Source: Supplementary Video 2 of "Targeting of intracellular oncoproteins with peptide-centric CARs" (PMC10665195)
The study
The authors engineer human T cells with a chimeric antigen receptor (CAR), 10LH, designed against a peptide of the neuroblastoma protein PHOX2B presented on the surface molecule HLA-A*24:02, and test how the T cells act on different cancer cell lines in culture.

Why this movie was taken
It is one of a pair of co-culture assays. Here the tumour cells are SW620, a human colorectal adenocarcinoma line that carries HLA-A*24:02 but does not express PHOX2B. 10LH CAR T cells are mixed with them at 5 T cells per tumour cell in a 96-well plate at 37 °C, in an Incucyte imager. Single panel: grey transmitted-light image with a red overlay from a caspase-3/7 dye, which reports apoptosis; T cell clustering is the other readout. The T cells carry no separate colour label in this view. Field 1.75 x 1.29 mm, scale bar 400 µm. The printed clock runs from 0 to 1 d 21 h (45 h); 47 frames, about one per hour.

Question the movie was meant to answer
How do the tumour cells and T cells behave together over time, and does the caspase signal or T cell clustering change?

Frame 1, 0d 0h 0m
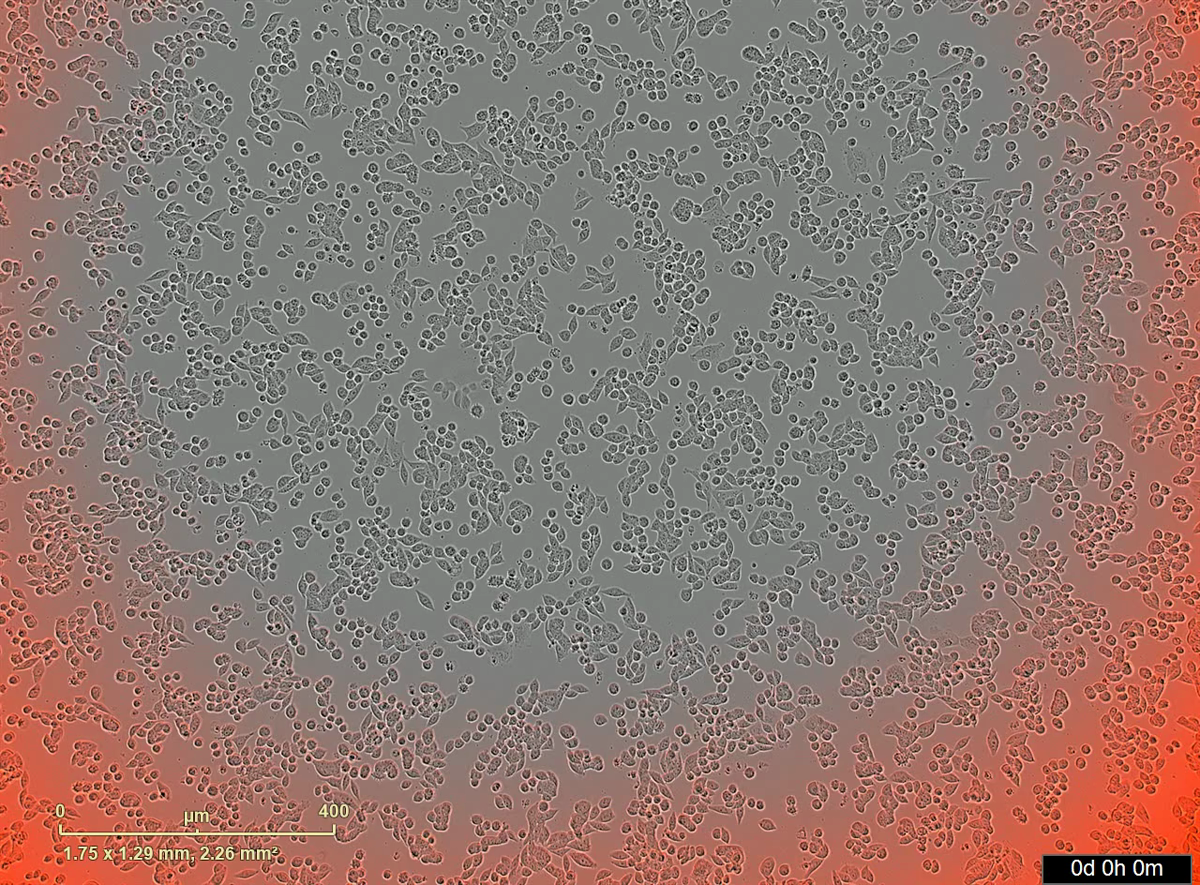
The SW620 colorectal cancer cells are probably still alone on the substrate. SW620 cells carry HLA-A\*24:02, which displays fragments of the cell's own proteins, but without PHOX2B they should lack the peptide the 10LH CAR was designed against. When a CAR does engage its target, T cells are known to release perforin and granzymes that trigger caspase-3/7 in the tumour cell, and often proliferate into clusters. The co-culture therefore asks whether 10LH needs the PHOX2B peptide, or would also attack cells presenting other peptides on the same HLA molecule.

Spindle-shaped, polygonal and round cells sit singly or in small islands with open substrate between them, so the tumour has room to grow. The round cells are mostly about 11-14 µm across, some with knobbly, blebbing surfaces. SW620 cells in culture are known to be often spherical and to bleb strongly (PMC3492328), so roundness here need not mean a T cell or a dying cell. Five T cells per tumour cell should give a crowd of smaller cells outnumbering the rest, and none is present. No distinct caspase-positive cells stand out; the smooth glow toward the edges ignores cell outlines and is background, although it could hide weak apoptotic signal there.

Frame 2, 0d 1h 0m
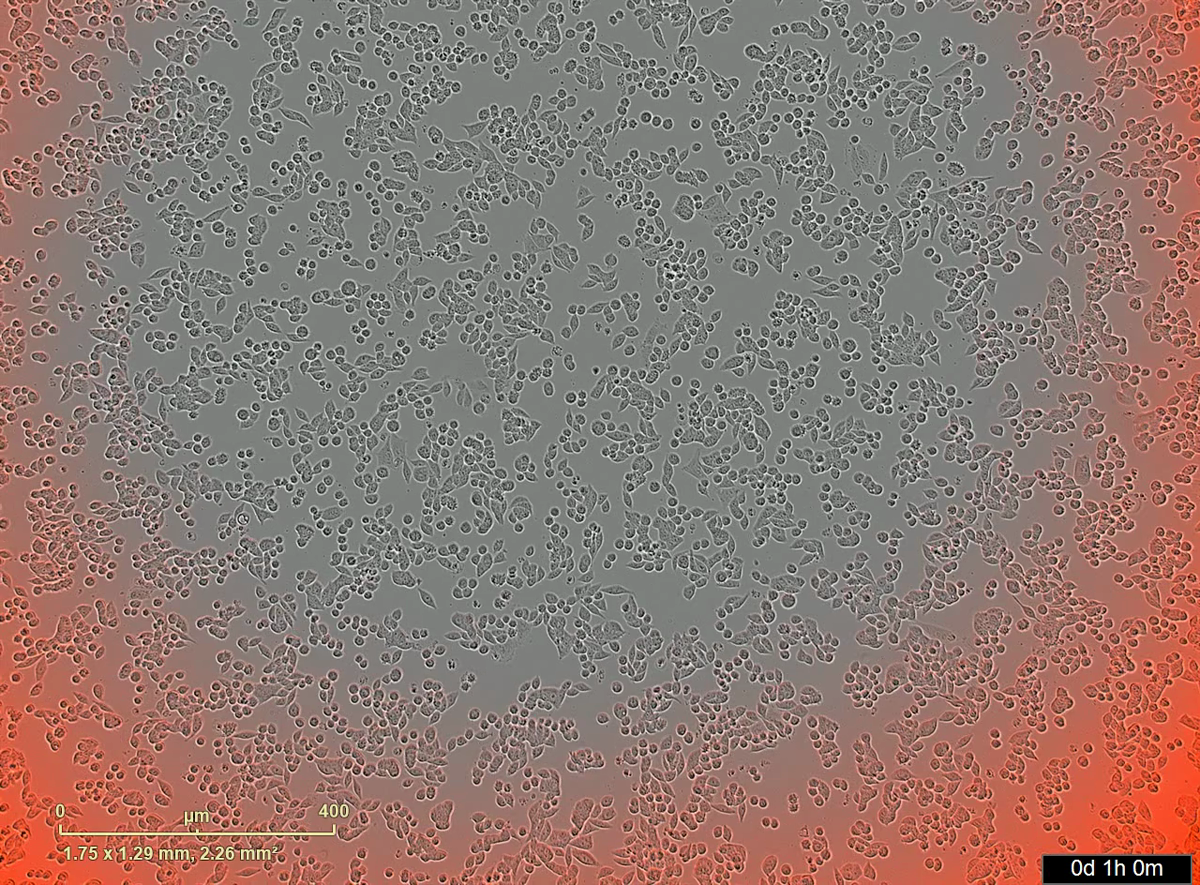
The SW620 cells stay in place over this first hour while changing shape in small ways. Where a cell can be matched directly between the two times, it has usually moved no more than about 2 µm; others round up, flatten, swivel or nudge against neighbours, so islands keep their positions but alter their outlines. This is what adherent tumour cells with active actomyosin contraction would do on their own, and it needs no T cells. The round cells are probably loosely attached or blebbing SW620 cells, and their slight re-sorting is not T cell scanning.

There is still no crowd of small lymphocyte-sized cells, and the open spaces remain open. No distinct caspase-positive cells appear and the population does not shrink or fragment, so these tumour cells provide a healthy baseline with little visible death. The interval says nothing yet about CAR recognition.

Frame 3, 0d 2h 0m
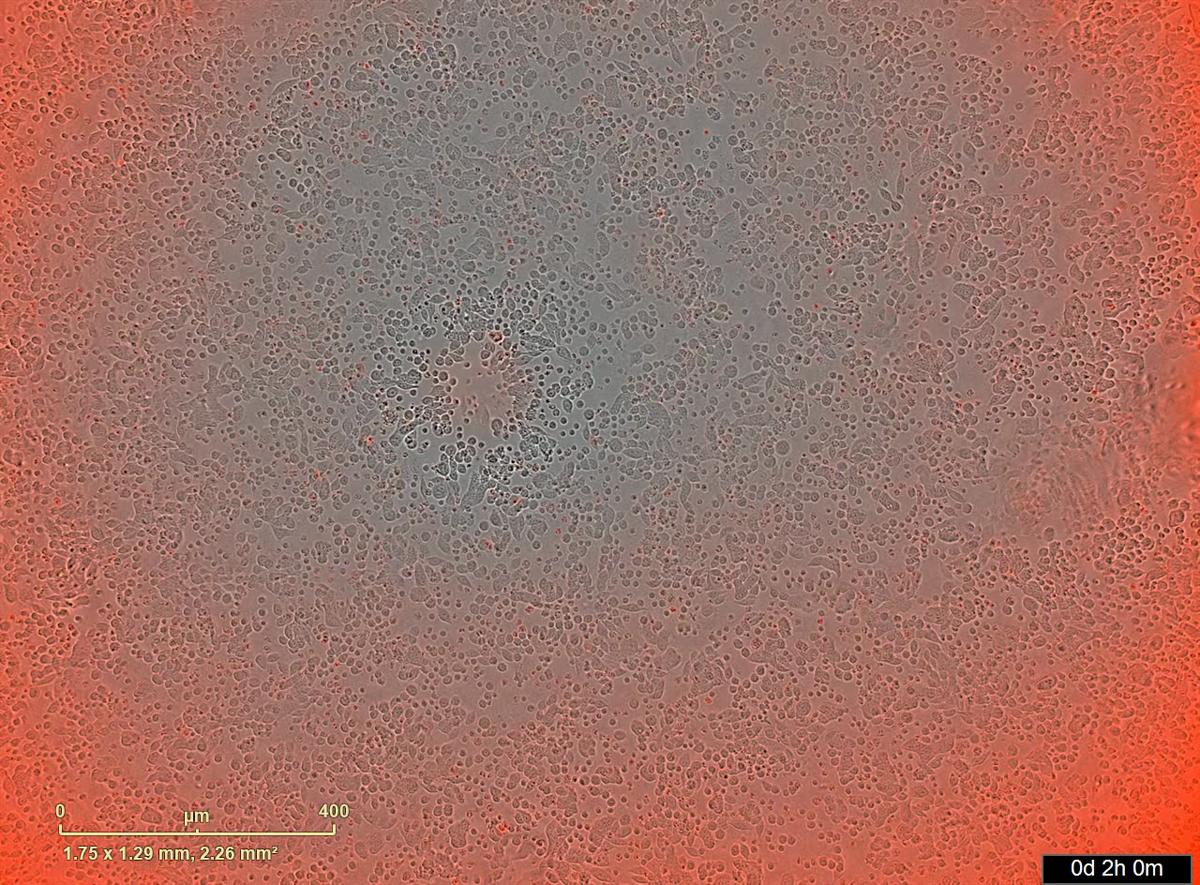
The T cells have probably only now entered the well: within one hour many small, compact cells, mostly under 10 µm across, appear between and over the larger SW620 cells, far too quickly for division. The tumour cells themselves remain where they were. A bare gap near the middle of the well, roughly 100 µm wide, stands out more strongly now, but the same spread and round cells border it as an hour ago, and a few thin, hazy cells still lie in its lower part. It was open substrate from the start, so it is neither a zone of killing nor a place cleared by adding the T cells.

Small, faint caspase-3/7-positive spots are now distinct, though few. They could be apoptotic T cells or debris carried in, or tumour cells damaged by handling; dye added at the same step could also have revealed existing death, since the background glow rises too. Most SW620 cells remain unlabelled, and the T cells show no large clusters.

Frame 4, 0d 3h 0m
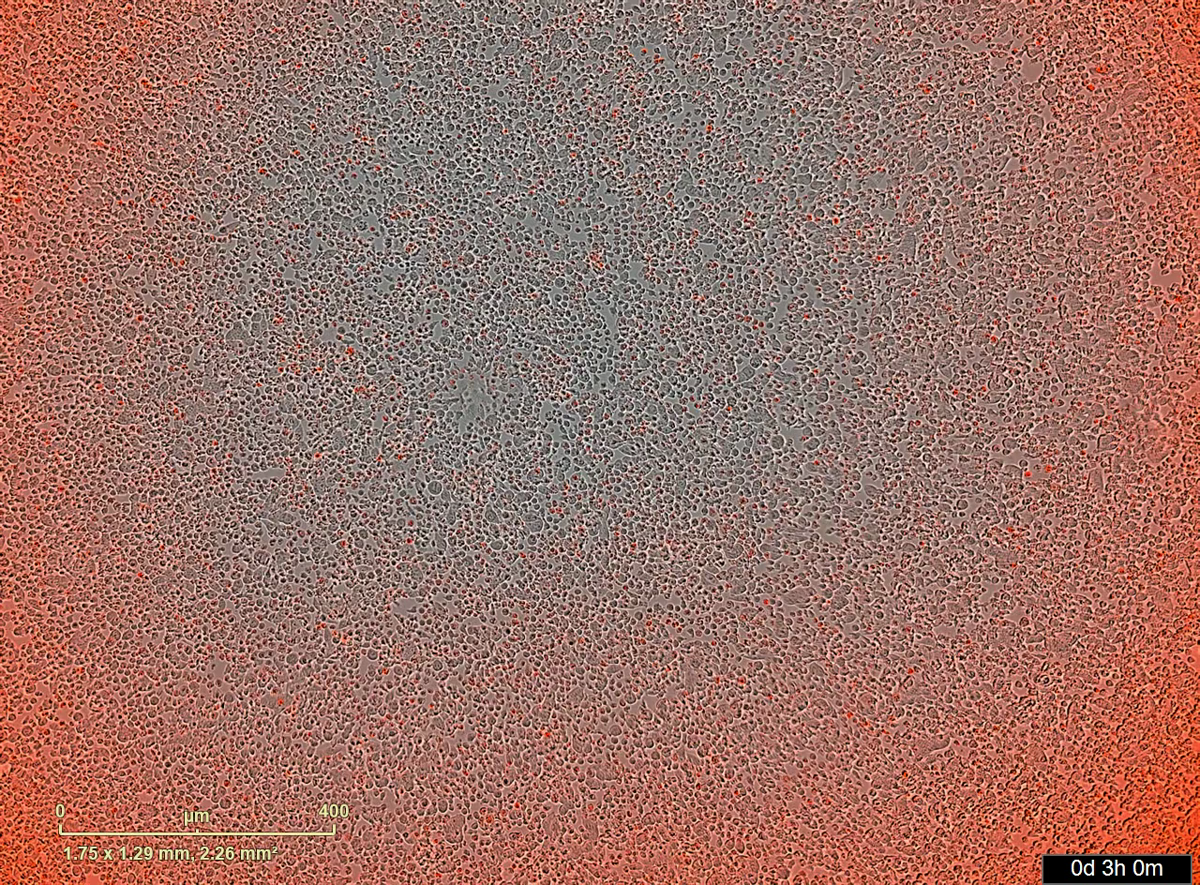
The bulk of the T cells has now reached the bottom of the well. Small, compact cells form a nearly continuous carpet, with the larger, spread SW620 cells still visible among them. T cells cannot divide this fast, so they were probably still sinking from suspension, or a further addition was made. The 2 h frame therefore caught only part of the dose, and this one is the better starting state for judging recognition. Flat, elongated cells now radiate into the bare gap near the middle, probably SW620 cells spreading from its border, and rather few T cells lie on them.

The carpet puts T cells against almost every tumour cell, but crowding explains that contact without CAR engagement. The T cells remain mostly in an even layer with small gaps, without dense clusters. Caspase-3/7-positive spots become far more numerous, but many are T-cell-sized and they cover under 1% of the layer. Dying T cells or debris arriving with the suspension would probably explain most of them, although early tumour-cell death cannot be excluded without a T cell label.

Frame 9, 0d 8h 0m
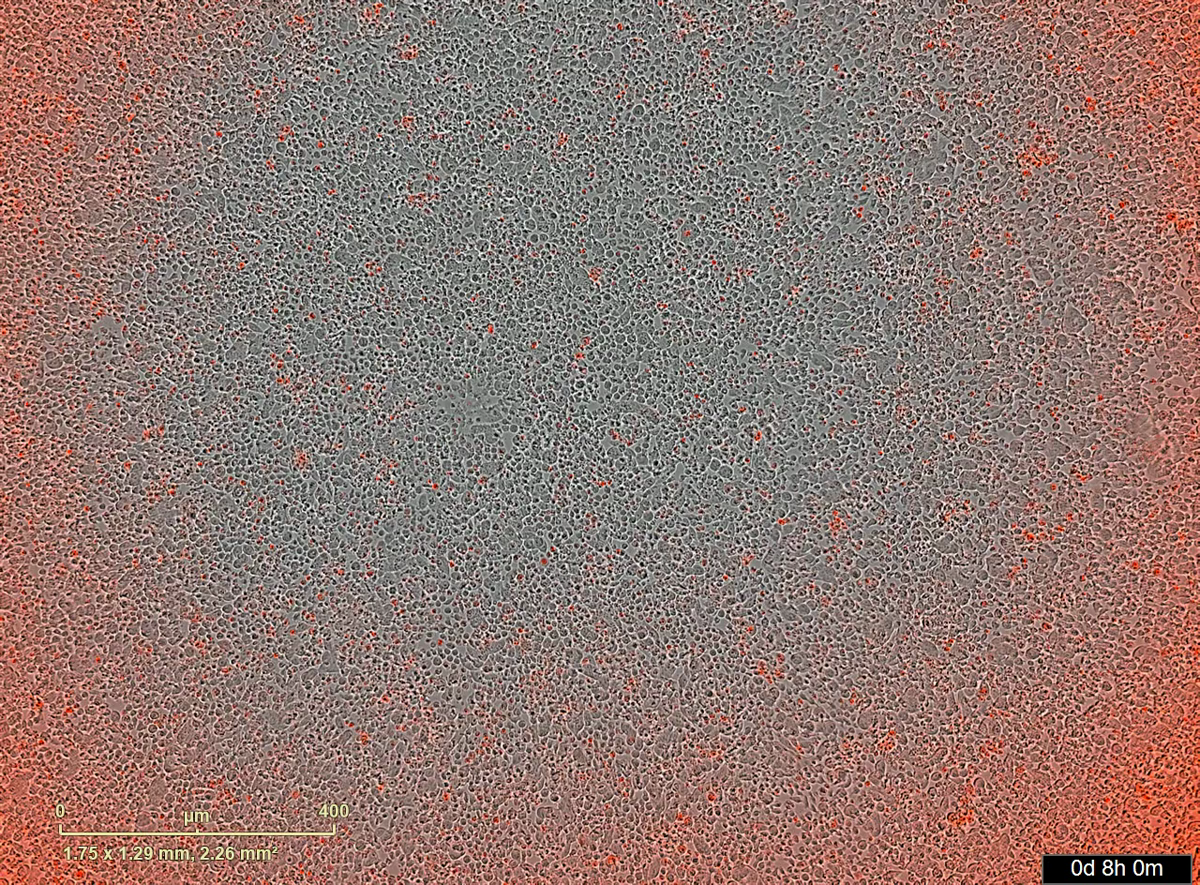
The T cells and SW620 cells settle into a more continuous mixed layer over these five hours, while a pulse of apoptosis passes through it. Many of the small gaps seen at 3 h have closed, probably because T cells crawl into open spaces and tumour cells spread beneath them; late settling could add cells too. Flat, broad SW620 outlines remain visible between the T cells, and the tumour layer does not retract or round up as a whole.

Caspase-3/7-positive material more than doubles, from about 0.8% of the central area at 3 h to about 1.9% at 6-7 h, and is already lower by 8 h. Single spots also give way partly to small groups a few tens of micrometres across. The companion well with PHOX2B-positive SKNAS targets shows an early rise of the same shape and similar size, so this pulse probably follows from adding the T cells and dye, as fragile T cells die, rather than from CAR recognition. Moving T cells may then sweep remnants together, or single tumour cells may be fragmenting; without a T cell label these cannot be separated. The groups are far smaller than large T cell clusters.

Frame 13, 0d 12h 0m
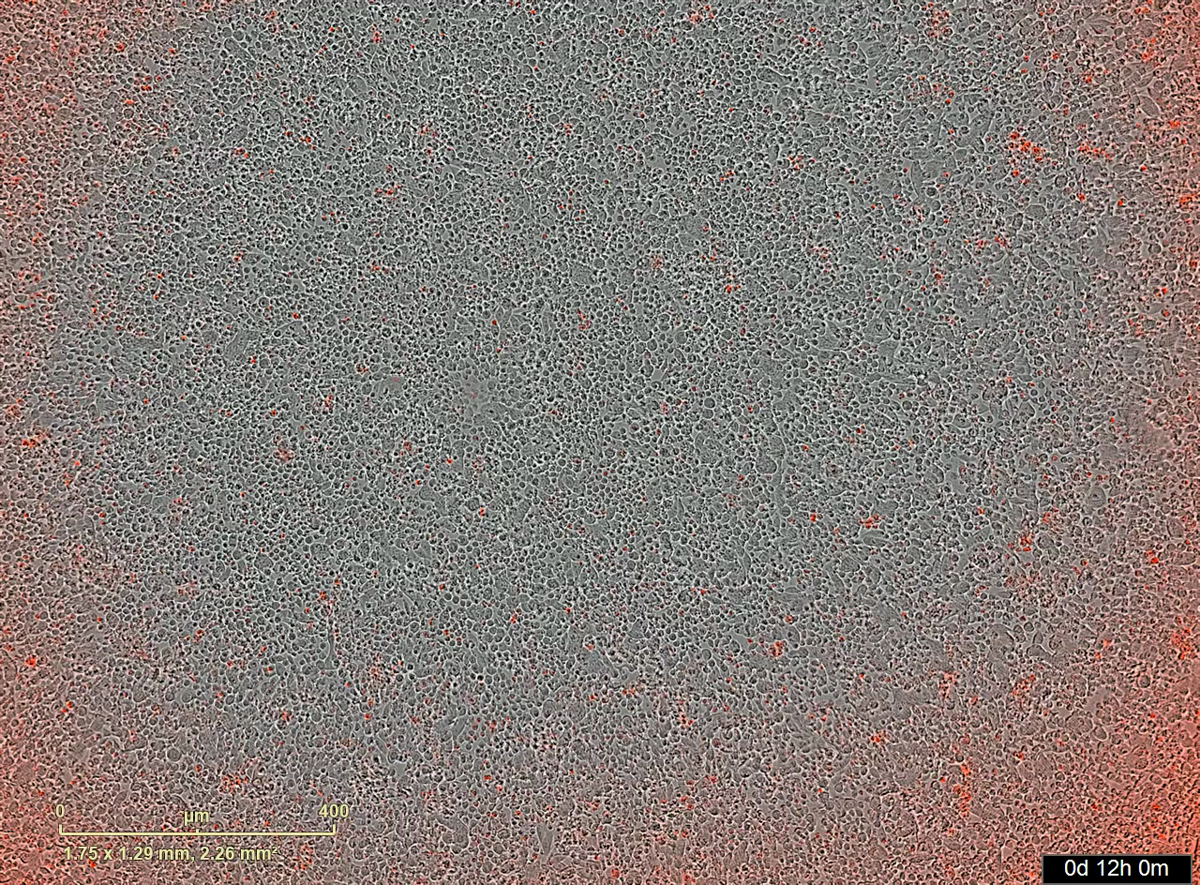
The co-culture is still not mounting a collective response, and the early pulse of apoptosis is dying away. About nine hours after the T cell carpet formed, almost every SW620 cell has had T cells against it. T cells can kill tumour targets within minutes to hours, although they took about 21 h on average to kill cultured skin cells (PMC4011687), so absence at 12 h is suggestive and not yet decisive. The small cells shuffle locally but stay in an even layer, and flat, broad tumour cells persist between them without retracting together.

Caspase-3/7-positive area halves over these four hours, from about 1.5% to 0.75%, with fewer spots, while a few groups persist. Dead cells probably break up and lose signal faster than new ones appear. In the companion well with PHOX2B-positive SKNAS targets the signal instead holds at about 2% over the same hours, so the fall is not simply fading dye. This fits 10LH finding too little of its target peptide on HLA-A\*24:02, though slower or weak killing remains possible. Which cells are dying remains unresolved without a T cell label.

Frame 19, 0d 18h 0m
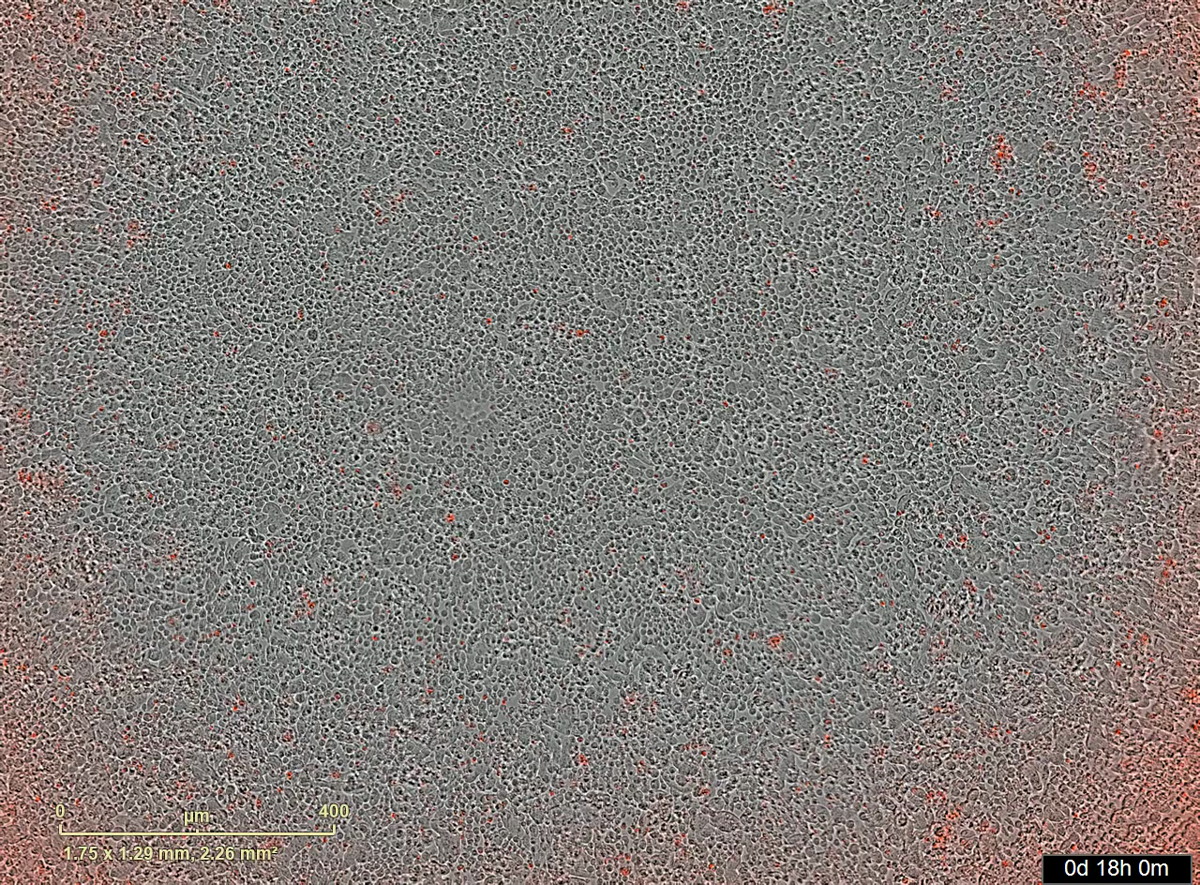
The SW620 layer keeps its hold through these six hours, and 10LH T cells still do not organise an attack on it. Flat and elongated tumour cells remain spread between the small cells. Toward the well side where the change is greatest, their outlines form a more continuous, streaked sheet, probably because they are spreading and perhaps dividing, although no divisions can be followed here.

Small patches of rough, refractile cells, up to roughly 80 µm across, now interrupt the even carpet. Some carry weak caspase-3/7 signal but much of each patch is negative, so they could be loose T cell groups, or dead cells and debris gathered on top. They are few and flat, not the large clusters expected from strong CAR-driven activation.

Most caspase-positive groups shift, break up and fade within hours, but a few can be followed through all six, drifting by up to a few tens of micrometres without spreading to their neighbours. The signal falls further, from about 0.75% to 0.5% of the central area. That supports clearance of the early dead with a low background death rate, rather than a delayed wave of killing.

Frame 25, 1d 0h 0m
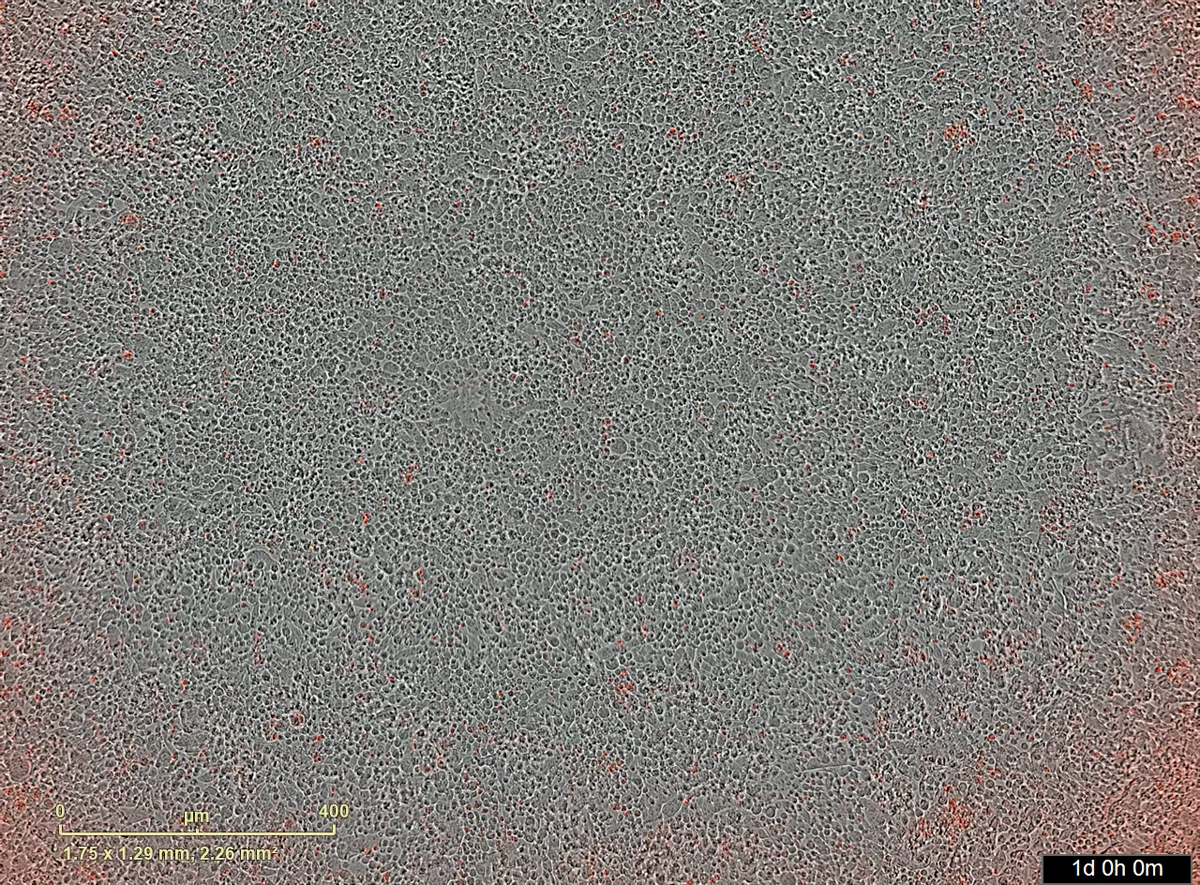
A full day in, the SW620 layer still holds and the T cells still show no concerted attack. Broad, flat tumour cells and streaked sheets persist beneath and between the small cells, with no spreading gaps or general retraction. The rough, refractile patches become somewhat more widespread but loosen, shift and re-form within hours. That favours loose, changing gatherings of T cells, probably with some debris, over the stable, growing clusters expected from strong CAR activation. Crowding as tumour cells spread or divide could contribute.

Caspase-3/7 signal keeps falling, to about 0.3% of the central area, and levels off in the last few hours as a scattered minority. At least two small groups remain recognisable throughout these six hours, moving by a few tens of micrometres at most. Neither sets off an expanding zone of death; they are probably dying cells or remnants jostled by motile neighbours. A level floor suggests that slow background death is now about balanced by clearance. This strengthens the case against strong recognition, but weak killing of individual tumour cells cannot be excluded.

